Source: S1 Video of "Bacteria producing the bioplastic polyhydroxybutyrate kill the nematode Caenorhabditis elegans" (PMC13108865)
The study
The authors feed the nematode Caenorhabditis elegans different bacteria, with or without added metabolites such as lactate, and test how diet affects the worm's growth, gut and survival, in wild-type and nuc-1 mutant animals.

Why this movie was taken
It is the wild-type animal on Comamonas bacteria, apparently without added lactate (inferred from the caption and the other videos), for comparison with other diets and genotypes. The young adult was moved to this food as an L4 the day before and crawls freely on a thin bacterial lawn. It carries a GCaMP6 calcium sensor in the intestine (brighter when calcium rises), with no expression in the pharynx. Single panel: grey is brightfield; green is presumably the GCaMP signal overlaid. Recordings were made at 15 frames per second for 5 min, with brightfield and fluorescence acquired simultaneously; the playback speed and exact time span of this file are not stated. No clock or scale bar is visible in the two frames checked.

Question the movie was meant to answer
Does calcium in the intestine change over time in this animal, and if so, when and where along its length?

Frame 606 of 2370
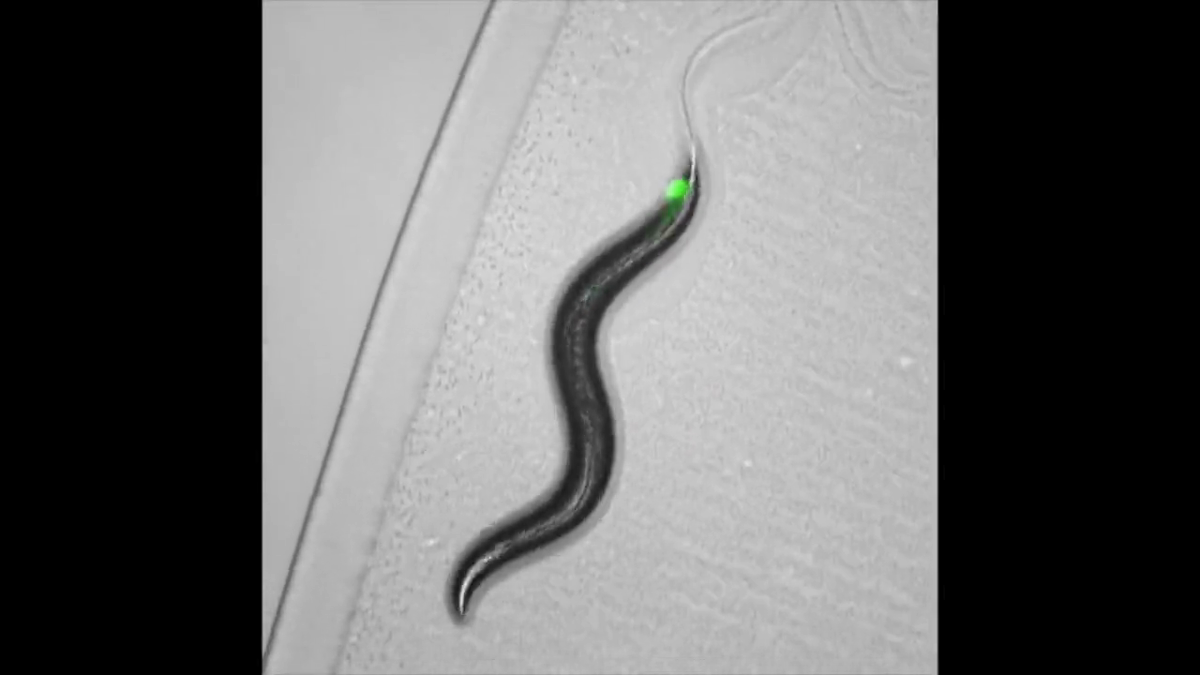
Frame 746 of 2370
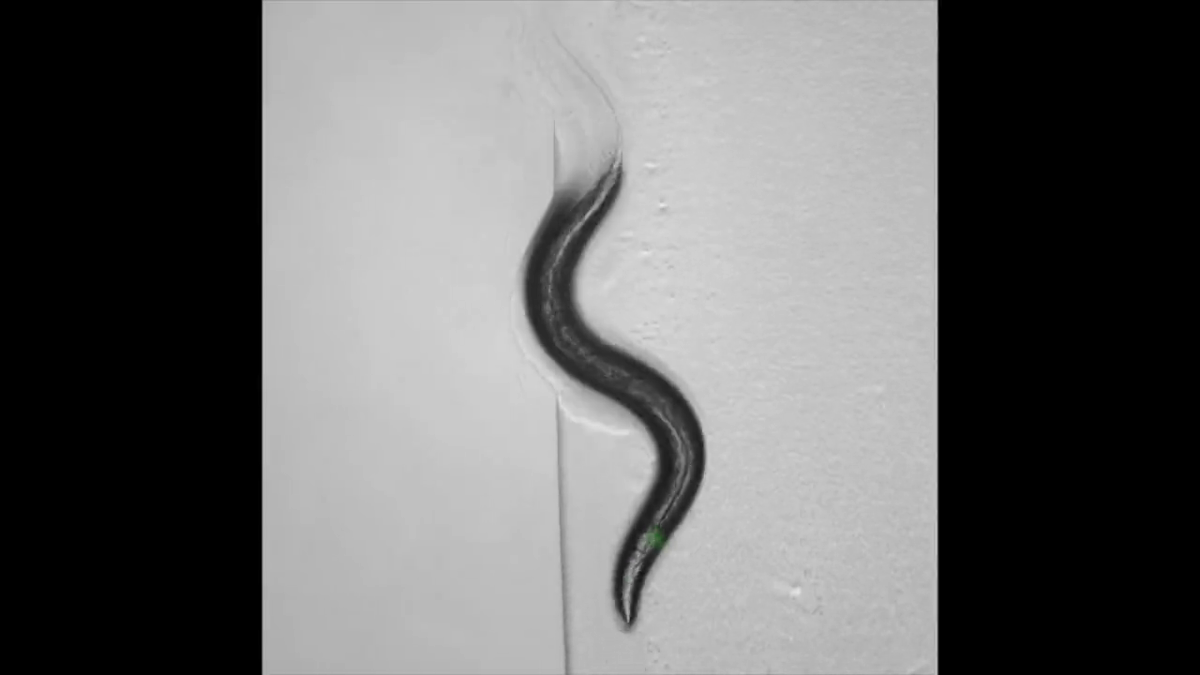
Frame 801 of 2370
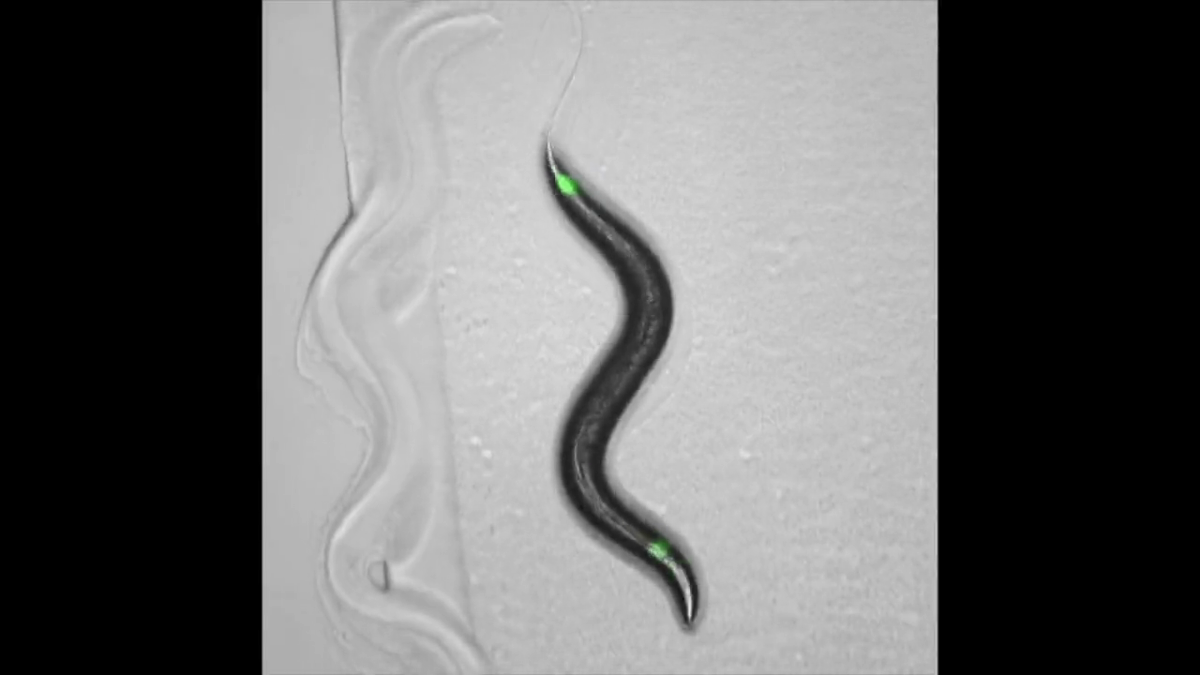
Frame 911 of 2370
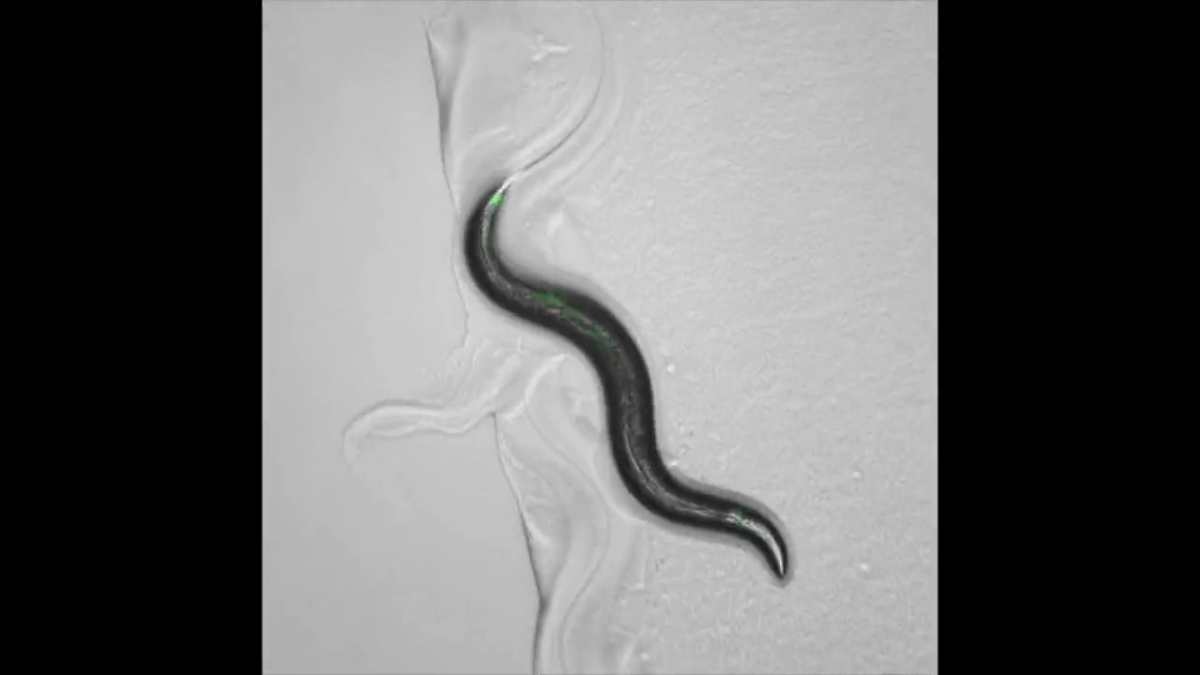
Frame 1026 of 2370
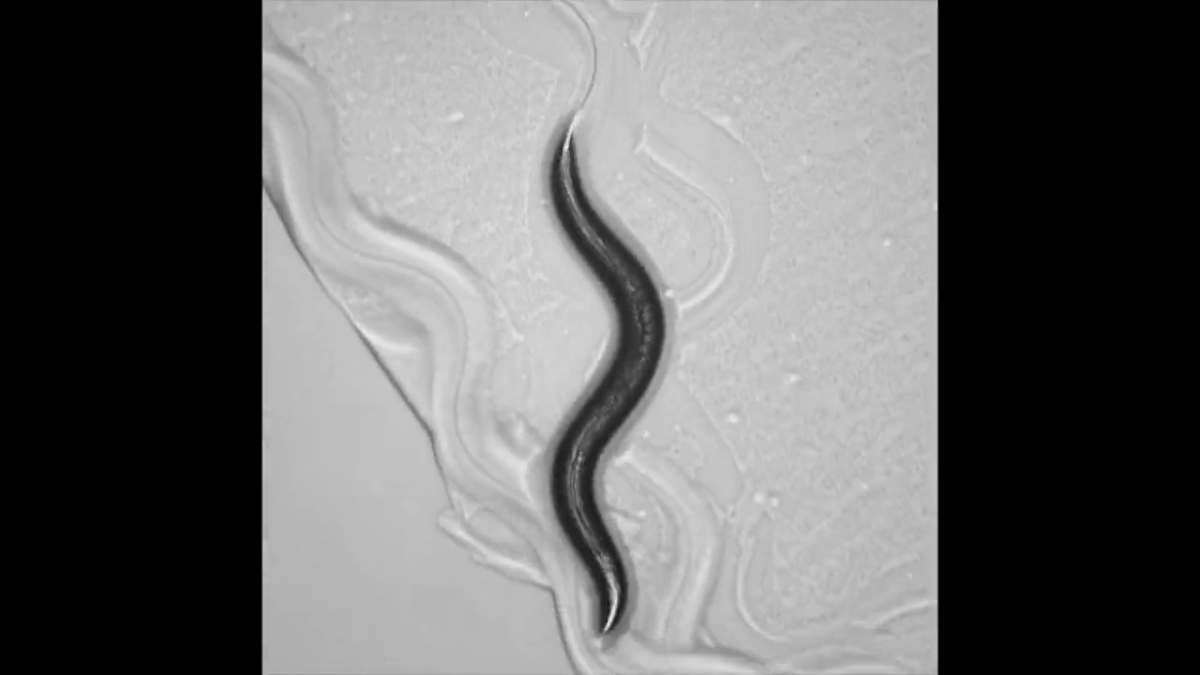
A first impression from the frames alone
Tail calcium after-pulse recurs at nearly the same delay, about 74-75 file frames (about 10 s), after three successive waves. Notes place wave peaks at 531, 855 and 1198, and late tail brightenings at 606, 929 and 1273, giving delays of 75, 74 and 75 frames. The third was about sevenfold and the fourth nearly threefold while the rest of the gut was dimming. Sampled frames 606, 954 and 1275 show a bright tail with a mostly dark middle. A posture effect would have to recur at the same point after each wave. A time-locked second IP3-receptor release in the pacemaker cells, failing to spread into refractory neighbours, is a possible cause. The sixth cycle had a brief weak brightening between 1986 and 2021, a window that includes the same delay; the fifth had none. The match rests on three cycles, and frame 606 was a note frame rather than a fully measured peak. The after-pulse is not in the background, but I cannot say it is undescribed.

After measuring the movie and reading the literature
Worm tail gut glows again after calcium wave
In two worms on the plain bacterial diet, the rearmost gut brightened a second time about ten seconds after the peak of 8 of 11 gut-wide calcium waves, while the gut just ahead of it kept dimming; whether this is truly calcium could not be tested.

The missing test comes first: neither the movies nor the Methods passages read give a calcium-insensitive colour for this recording, so I can show a second rise of fluorescence but not prove that it is calcium.

In C. elegans a calcium wave sweeps the gut about every 50 seconds and drives defecation. The first reader reported that the tail end of the gut brightens again about ten seconds after three waves. I straightened the worm in every available frame and plotted green signal along its length.

The event is there. In this wild-type worm a second tail peak follows 5 of 6 completely recorded waves, 72 to 76 file frames after the gut-wide peak, about 9.6 to 10.1 s. One of the five rests on a single bright frame, and the fifth wave leaves only a shoulder. In the first four cycles the tail rises while the gut just ahead falls steeply. The light comes from the region that glows before each wave. The 'sevenfold' figure is inflated, because the overlay cuts low signal to zero.

A nuc-1 worm on the same diet shows it after 3 of 5 measurable waves, at 68 to 76 frames. That makes 8 of 11. Neither lactate-fed worm shows a rebound at a fixed delay: one worm per condition, so a hint only.

Some results cut the other way. After the largest rebound's trough, tail bend and sharpness changed together with the light. The first cycle has a small third bump at twice the delay. The size falls about fourteen-fold across six cycles here, but does not fall steadily in the second worm. Pooled over six cycles, the rebound survives correction for bend, sharpness, grey level and body length; rotation, gut refilling and cell pH remain untested. I give 65% to a true calcium rise. IP3-receptor release that fails to enter refractory neighbours is only one possible cause and nothing here tests it.

The paper plots the event without describing it in the passages read. In Fig 6C the untreated wild-type kymograph, apparently this animal, has separate tail hot spots after early waves, including in the enlarged inset. The text treats regular waves and ectopic mid-gut events. The nearest paper opened, PMC9374441, recorded the rearmost gut cells and mentions no second peak, but I could not view its traces, and the classic wave papers were not reachable. A precedent may exist.

The next step is cheap: the strain carries intestinal mCherry, and the authors hold kymographs of dozens of animals. Aligning all waves would show how common the after-pulse is and whether diet matters.

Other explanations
1. Cytosolic pH recovery un-dimming GCaMP. For: intestinal pH oscillates with the cycle (PMC9374441); pH sensitivity of GCaMP is established knowledge. Against: expected beyond the rearmost gut. Untested. About 13%.
2. Mechanical or optical effect: tail refilling after expulsion, focus or rotation. For: posture is locked to the defecation cycle (PMC4657007), and in cycle 3 bend and sharpness change with the rebound. Against: no consistent change in the other cycles, pooled regression leaves the rebound, and it lasts through many bends. Rotation and thickness untested. About 15%.
3. Calcium from another source (store-operated or membrane entry, neuropeptide feedback) instead of IP3-receptor release: not separable, included in the 65%.
4. Display artefact or noise: about 7%. For: clipping exaggerates small signals, and S1 cycle 6 is one frame. Against: smooth multi-frame rises at a fixed delay and the independently scaled Fig 6C.

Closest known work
Nearest opened: PMC9374441 (passages), ratiometric D3cpv traces of the rearmost int9 cells in freely moving worms. Same cells and behaviour; passages and captions mention no second peak, but the traces could not be viewed, so it may already show one.
PMC13108865 (source, opened): plots it in Fig 6C, undescribed in passages read.
PMC11774402 (opened, passages): same sensor; regular waves on food, high-frequency waves with tyramine; no posterior after-pulse mentioned.
PMC9120479 (opened, passages): enteric neuron spikes about 3 s after the gut wave, much earlier than 10 s.
PMC4657007 (opened, passages): movement and posture locked to the cycle; no after-pulse mentioned.
PMC2409367, PMC3784516, PMC6952083: seen in search, not opened. Nehrke 2008, Teramoto and Iwasaki 2006, Peters 2007: not opened.
Left as new: an explicit description of a roughly 10 s, tail-restricted second rise with its timing in two animals.

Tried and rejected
Total green signal could not localise the event; midline kymographs were used. Tail bend as sole cause: correlations with detrended tail signal between -0.30 and 0.24, none significant. Bend, sharpness, grey and length regression did not remove the pooled rebound. A general run-down: S1 falls from cycle 2 to 6, but S3 does not decline steadily (about 11.9k, 20.7k, 10k, none, 12.4k). A general after-pulse of both gut ends: head peaks do not recur at +72. A batch run stopped after S2 and movies were rerun singly. S3 head-tail flips near 538 and 1582 corrected by hand; in S2 orientation fails near 4450, so its last wave was not counted.

